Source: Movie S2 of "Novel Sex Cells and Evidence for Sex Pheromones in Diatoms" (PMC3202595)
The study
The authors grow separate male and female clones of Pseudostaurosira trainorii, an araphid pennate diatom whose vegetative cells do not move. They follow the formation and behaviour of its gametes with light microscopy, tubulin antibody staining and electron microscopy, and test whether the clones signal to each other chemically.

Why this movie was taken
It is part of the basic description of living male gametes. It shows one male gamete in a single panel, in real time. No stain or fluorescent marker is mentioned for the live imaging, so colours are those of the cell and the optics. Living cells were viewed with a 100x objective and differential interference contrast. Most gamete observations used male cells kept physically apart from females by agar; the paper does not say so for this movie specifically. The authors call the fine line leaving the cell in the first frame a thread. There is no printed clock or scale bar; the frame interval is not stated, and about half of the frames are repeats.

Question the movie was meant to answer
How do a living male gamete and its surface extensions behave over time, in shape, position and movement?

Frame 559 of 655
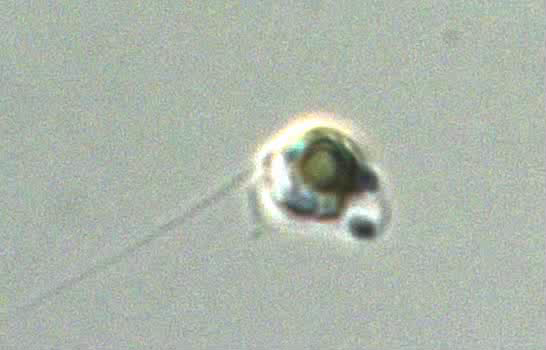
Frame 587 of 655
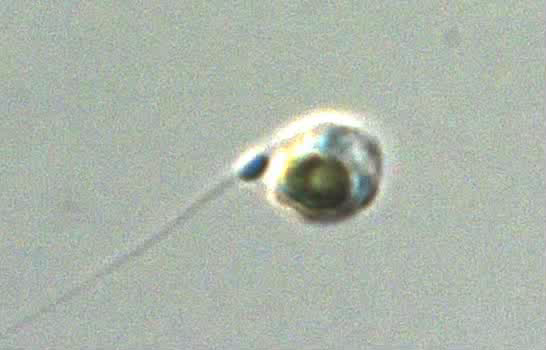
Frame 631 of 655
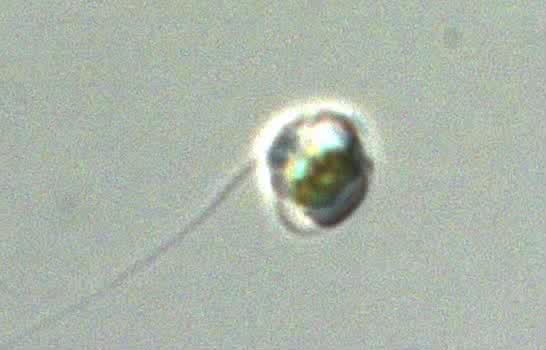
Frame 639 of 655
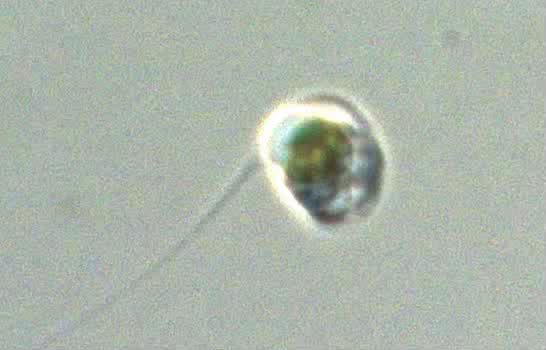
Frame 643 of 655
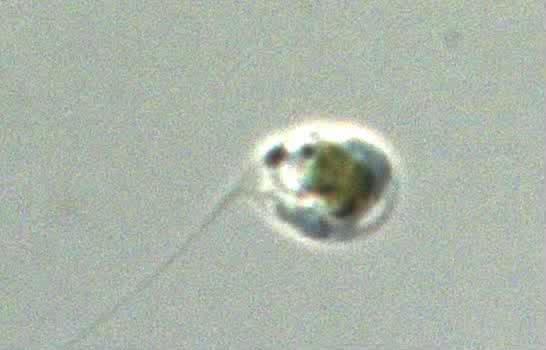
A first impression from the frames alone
The cell body turns beneath a long thread that keeps almost the same direction. Seen: the plastid, dark granule, clear areas and marginal blister circle clockwise, while the outer thread stays near one direction and its visible root stays on one side of the cell. In frames 639-643 the blister and granule pass that root without sweeping the thread round. Established: at this scale the torque on the body must be balanced by the thread or by a surface. Inference: the thread base may slide along or swivel in the cortex, so thread and body would act as a rotary pair in a cell without flagella. A base hidden near the rotation axis, above or below the cell, is the main alternative.

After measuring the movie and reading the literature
Diatom gamete turns under its trailing thread
A diatom male gamete spins while its long thread keeps leaving from one side, and in none of six bouts of thread extrusion did the cell turn backwards to unwind it (in three it turned the winding-in way), so the thread probably slides along the cell surface rather than just being reeled like cord on a fixed spool.

The male gamete of this diatom has no flagellum, yet it spins. The first reader saw the body turn while the long thread kept its heading, and asked whether the thread base slides or swivels.

What cannot be settled comes first: nothing here shows depth, the far tip, motors or the source of torque. Sliding is an inference from movement.

The observation holds. In frames 559-649 the body turns clockwise by about 714 degrees (method checked), while the thread shifts by under 20 degrees until frame 645, then swings to 262 degrees. A projection on the outside of the cell crosses the thread's exit point, so the surface turns too. The blister passes at about 633-635, not 639-643. The pattern recurs in 4 of 4 spinning cells looked at.

Geometry gives an ordinary first answer. The thread leaves as a tangent on the side where clockwise turning winds it in. The apparent root is where a wound thread peels off. The paper says so: gametes spin to reel in threads, which wind round an equatorial ring. Early in this movie a free tip wraps on by about the expected amount (read by hand).

A spool with a fixed end should then turn backwards to pay thread out. In six extrusion bouts it never did. In three of them (two in Movie S1, one in Fig. S7) it turned the winding-in way: in Movie S1 a bead moved out 150 pixels during 137 degrees of such turning, where a spool predicts about 120 inward; in Fig. S7 the vacuole makes roughly 1.2 turns by eye while the condensate moves out. In the other three the cell turned little, 2, 17 and 43 degrees, close to the paper's 'no spinning', and so against any rule that extrusion causes spin. In one of these the cell was carried about 275 pixels away along the thread without unwinding.

Other results weaken the case. Spacing between two beads is steady only after turning has nearly stopped, and scatters from 84 to 103 pixels before, so beads moving along the thread are not excluded during the spin. New growth at the base could also lengthen the thread. The blob in the main movie moved 17 rather than 58 pixels, but its tether may stretch.

I favour a coil that can slide along the cortex, which supports the 'slide along' half of the original idea in revised form. Nothing supports a swivel, and an axial base is unlikely. Turning while reeling is in print; winding-sense turning during extrusion was not found there, though its images are in the authors' own figure. Filming tip, bead and surface mark together would decide it.

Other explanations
1) Pure spool with a thread end fixed in the cortex. For: text and SEM Fig. 4F-H; frames 9-19, about 187 px of thread versus about 176 px expected (hand reading). Against: no backward unwinding in 6 of 6 extrusion bouts. As sole explanation 0.15.
2) Extrusion by new microtubule growth at tip or base while old turns stay wound or are broken down. For: would need no unwinding. Against: authors report condensates keep a constant distance from the tip and reject base depolymerisation in retrieval; base growth is not excluded by these data. 0.2.
3) Beads travel along a thread that is itself wound. For: far tip out of frame, spacing noisy during turning. Against: steady spacing at 114-123; does not explain the cell being pushed away at S1 400-460. 0.15.
4) Stretch of thread or tether. Could explain the 17 px blob result in the main movie, not 150 px outward at the base. 0.15 for that result only.
5) Contents streaming under a still surface. Against: projection passes the root, outline turns. 0.05.
6) Base hidden on the rotation axis. Against: line offset by most of a radius, equatorial tubulin ring from which the thread stems. 0.05.
7) Drift or repeated frames. Kept frames show no duplicates, dust stays put. Flow could contribute to the S1 400-460 displacement and is not excluded there. Under 0.03 for the main finding.

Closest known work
Nearest: PMC3202595, the source, opened in passages. Same: spinning, thread winding, equatorial coil, Movie S1 and Fig. S7 themselves. Left as new: turning in the winding-in sense during some extrusion, no backward unwinding in 6 bouts, and hence a thread that slides on the cortex.
PMC4081721, opened around keywords: Tabularia fasciculata male gametes spin and jump with pseudopodium extrusion and retraction; no body-angle versus thread-length measurement in those passages.
PMC5558960, opened around keywords: names motile male gametes in Tabularia, Pseudostaurosira and Ulnaria; no thread mechanics in those passages.
PMC7244531, not opened (abstract opening): kinesin-14 moves microtubules round each other in vitro; analogue only.
Recalled, not tested: rotary axostyles of devescovinid flagellates.

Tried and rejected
Plastid-angle tracking: unreliable near the cell centre, replaced by polar correlation. Main-movie thread kymograph: no usable bead, so inward feed at 619-649, the fastest turning, is unmeasured. Automatic tip detection in frames 1-41: failed on noise. First S1 bead tracker: locked on background, repaired and checked on overlays. Bright-bead values before frame 11 and after 39: mistracked, discarded. S1 thread fits at 113 and 119: discarded. My earlier reading of a constant 80 px bead spacing is narrowed by a check to frames 114-123. S1 260-400 retrieval: about 1085 deg of turning with the cell moving along the thread, not usable as a spool test because the far end is unseen. Searches for similar sliding or rotary systems found nothing close.

